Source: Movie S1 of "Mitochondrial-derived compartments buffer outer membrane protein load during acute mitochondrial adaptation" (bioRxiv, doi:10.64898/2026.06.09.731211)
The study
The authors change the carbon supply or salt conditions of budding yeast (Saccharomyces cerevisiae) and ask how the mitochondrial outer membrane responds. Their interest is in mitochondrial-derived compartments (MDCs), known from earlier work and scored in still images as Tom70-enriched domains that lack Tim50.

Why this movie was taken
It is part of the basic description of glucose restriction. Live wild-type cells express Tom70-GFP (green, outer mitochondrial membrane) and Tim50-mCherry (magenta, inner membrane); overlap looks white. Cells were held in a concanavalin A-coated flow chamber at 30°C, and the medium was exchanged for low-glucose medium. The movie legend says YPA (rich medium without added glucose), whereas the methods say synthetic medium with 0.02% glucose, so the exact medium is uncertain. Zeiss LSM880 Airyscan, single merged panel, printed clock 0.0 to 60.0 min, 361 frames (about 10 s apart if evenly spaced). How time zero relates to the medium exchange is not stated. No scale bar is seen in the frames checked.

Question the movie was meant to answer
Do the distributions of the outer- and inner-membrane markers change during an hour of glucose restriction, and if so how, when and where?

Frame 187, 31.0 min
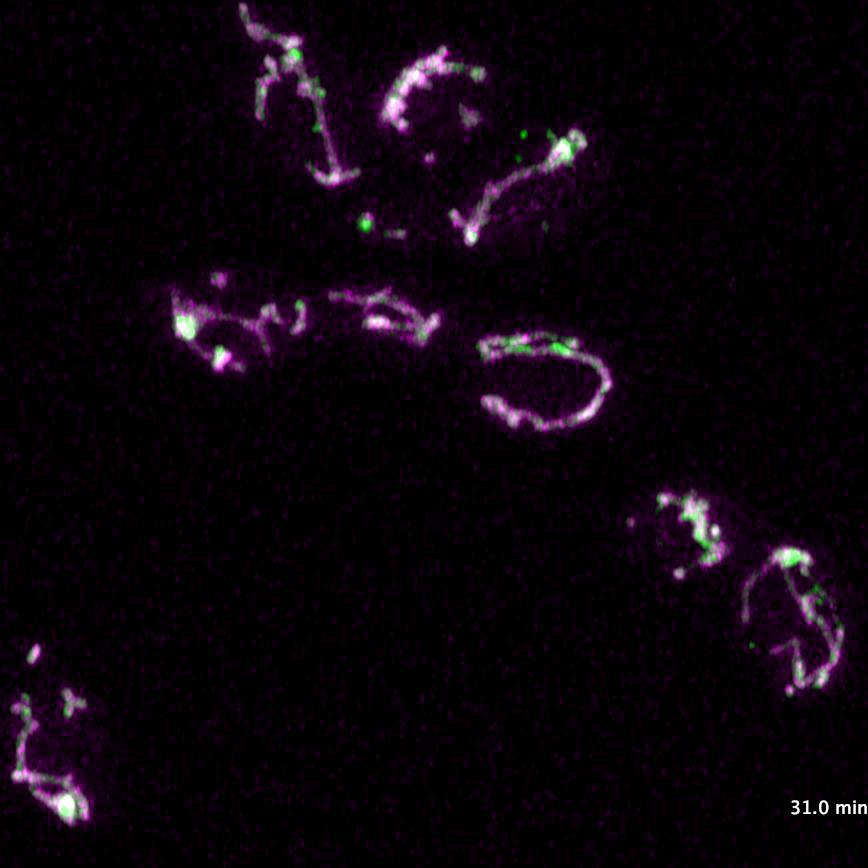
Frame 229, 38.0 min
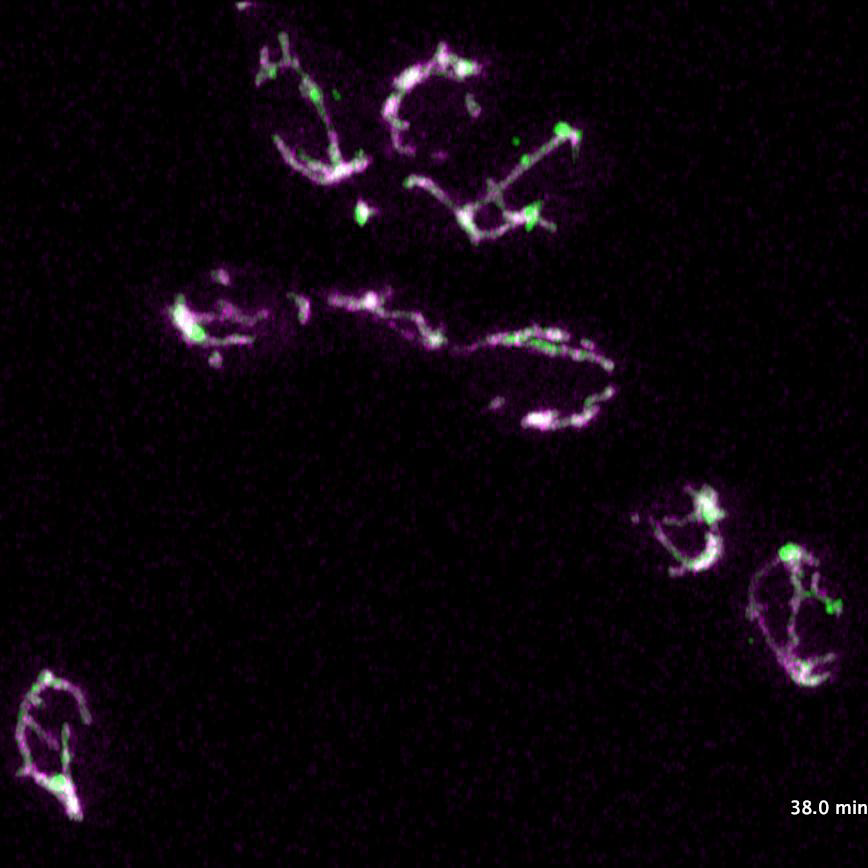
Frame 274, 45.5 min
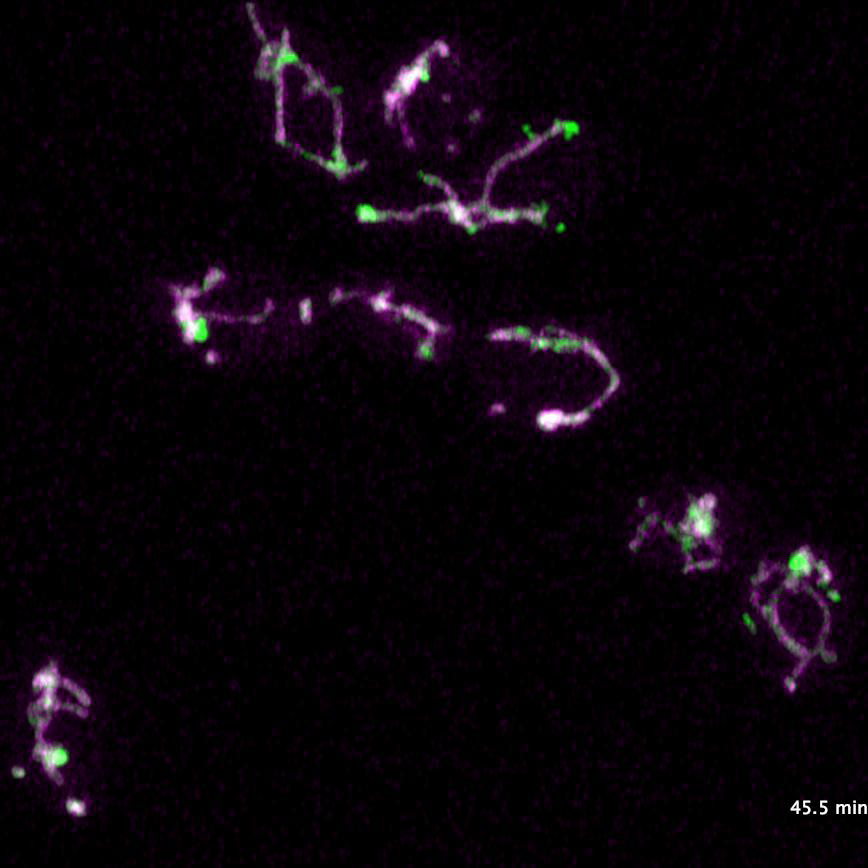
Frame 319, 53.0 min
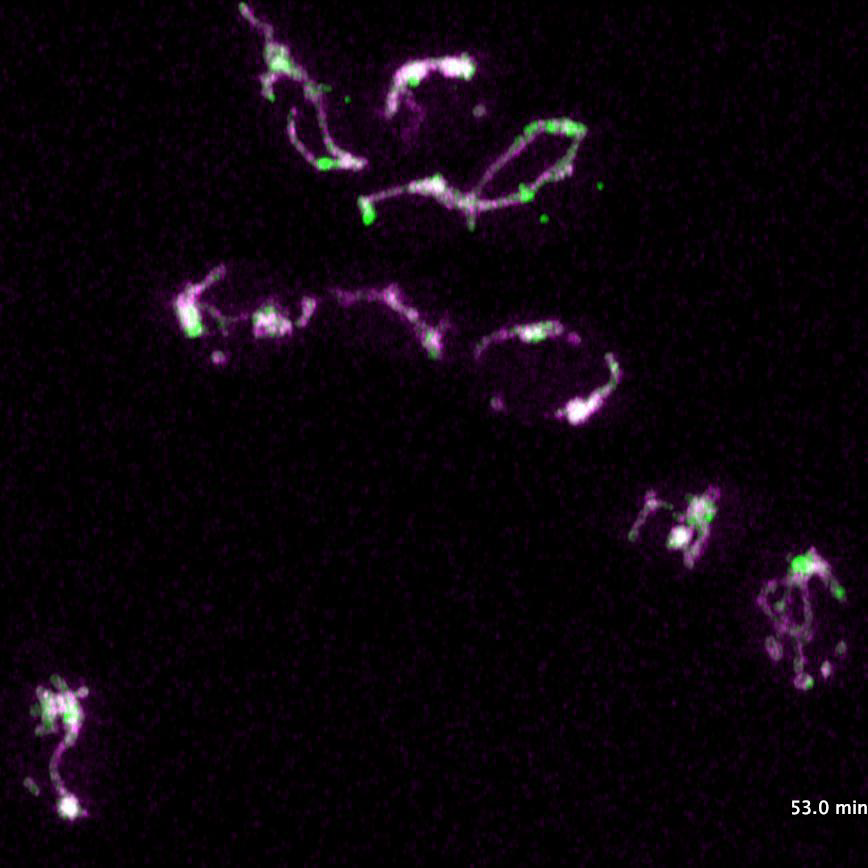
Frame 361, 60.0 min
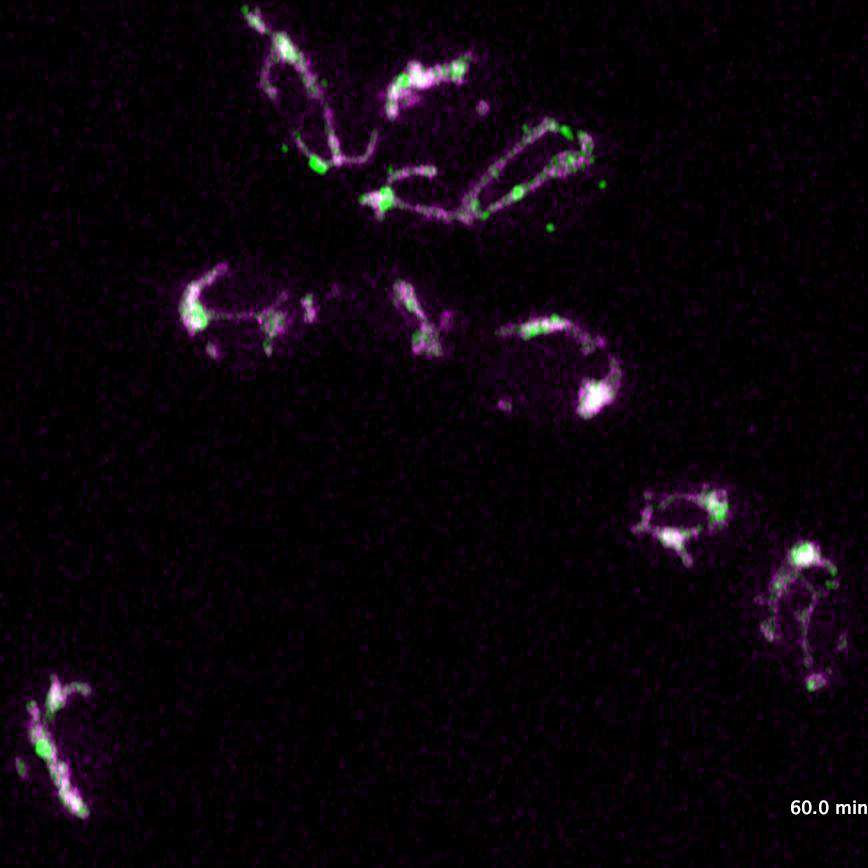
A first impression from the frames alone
Off-network Tom70 puncta hold position while nearby tubules swing away, and occur in more than one cell. Frames: Tom70 puncta without visible Tim50 stay near the same place beside the domain-rich cell after a tubule disappears at 31 min, and two others barely move late in the hour. Similar small puncta lie off the network in the larger neighbour (for example frames 247 and 274) and near the upper-left domain (frames 330 and 361), which the notes do not explain. Established: MDCs can be released from mitochondria in concanamycin-treated yeast. Inference: these may be released outer membrane anchored to ER, vacuole or cortex, or be tethered to unseen mitochondria.

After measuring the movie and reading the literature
Small outer-membrane specks persist off mitochondria
In one movie of glucose-starved yeast, small specks of mitochondrial outer membrane with little inner-membrane marker persist away from the visible mitochondria in 2 of 8 cell regions, and two specks in one cell stay almost still for twelve minutes while mitochondria move around them.

First, the limits. Whether the dots are physically separate, and what holds them, cannot be tested here: the depth imaged is unknown, and there are no z-stacks, photobleaching, other organelle markers, mutants or control movie.

Yeast mitochondria under stress build outer-membrane domains (MDCs) rich in Tom70 and poor in Tim50. The first reader saw small Tom70 dots off the network that hold still. The dots are real: they persist in 2 of 8 cell regions, are brief in a third, are absent from the first 60 frames, and are zero in a blank area.

The stillness is real but narrow. Two of five tracked puncta, both in the domain-rich cell, stay within a few pixels for 12 minutes (SD 1.4-2.8 px per axis) while the nearest tubule ranges over 25-37 px; neither drift nor shared motion explains this. Network overlaps or touches one of them twice, at frames 285 and 344-345, and both times it stays where it was. The other three do not support a general rule: one upper-left punctum shifts and fades, one moves and its later identity is lost, and one could not be tracked beyond frame 193. In the larger neighbour some dots become Tim50-positive fragments.

The red-to-green ratio is about 7-10 fold lower than in the network in display values, but some red remains at the dots, so Tim50 is low rather than absent.

Origin is partly seen. Of four first appearances examined, two are at the network just before (frames 156-160 and 325-326) and two are first seen already apart, near a domain. One of these cannot be securely linked to the later static punctum.

The best reading is that small MDC-type pieces separate and linger (~60%). A hidden thin link or unseen mitochondrion is the main rival, because network segments fade in and out of view. Anchoring to ER, vacuole or cortex is untested; one static dot lies near the cell edge and the other well inside.

The source passages read describe only formation and maturation of MDCs in this movie, with vacuolar degradation inferred from bulk blots. Figs 1-3 and S1 were viewed; Figs 4-6, S2-S5 and Table S3 were not. Hughes 2016 already reports fission-dependent MDC release and small cytoplasmic Tom70 bodies in very old or autophagy-deficient cells. What is left as new is a live view in low glucose of two near-static puncta in one cell.

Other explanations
1. Still joined by a thin or out-of-plane tubule, or held on an unseen mitochondrion (~28%). For: unknown and probably incomplete depth, residual red, larger-neighbour puncta turning into Tim50-positive fragments. Against: P2 and P3 static while the visible network ranges 25-37 px, and no network-level Tim50 on them (maximum 48 and 43 of 255) for 12 min. Not excluded.
2. Another organelle carrying some Tom70-GFP, e.g. peroxisomes, a subset of which is anchored at the mother cortex (PMC7659723, abstract only) (~8%). For: size, stillness, P3 near the edge. Against: 2 of 4 first appear at Tom70-rich network; MDCs exclude Pex11 in concanamycin (PMC4889329). No marker here.
3. Autophagic body in the vacuole (~3%). Against: such bodies show constant Brownian motion (PMC4889329); these are still. Docking at the vacuole surface is not excluded.
4. Noise, drift or debris (~1%). Against: blank count 0, first 60 frames 0, independent jitter, inside cell haze.
5. Display scaling and compression may exaggerate the Tim50 deficit; ratios are relative only.

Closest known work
Nearest opened: PMC4889329 (Hughes 2016). Same: Tom70-GFP MDCs exclude Tim50 and are released by Dnm1/Fis1-dependent fission; small cytoplasmic Tom70-GFP vesicle-like structures occur in very old cells (Dnm1-dependent, Atg5-independent) and in concanamycin-treated atg5-null cells. Left as new: a live, two-colour view in wild-type cells under glucose restriction, with 2 near-static puncta in one cell and 2 contacts that leave one behind. Also: PMC13278180 is the source itself; PMC13605720 (opened, only abstract-length text, a check, no match); PMC7659723 (Inp1 peroxisome tether, abstract only). Ten searches' worth of results on MDC release, ER contacts and yeast mitochondrial vesicles returned no paper tracking free MDC fragments, but other MDC papers the source cites were not retrieved, so absence is weak.

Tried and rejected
Drift as the cause of stillness: rejected. Intensity jumps: none found in four tested regions or the whole field. Automatic tracks of P1 after 193 and P2 before ~286: discarded, tracker jumped to the network or domain. Larger neighbour as equal evidence: downgraded. Magenta-only count as control: not usable, dominated by early red noise (1.18 per frame in the blank area in frames 1-60) and magenta fragments. First tracking script failed for memory. My earlier draft said P3 moved outward ~40 px by frame 280 and had constant brightness; re-reading a check shows ~10 px by 280 and a later jump at 286-288, and brightness was not shown to be constant. Both statements are withdrawn.

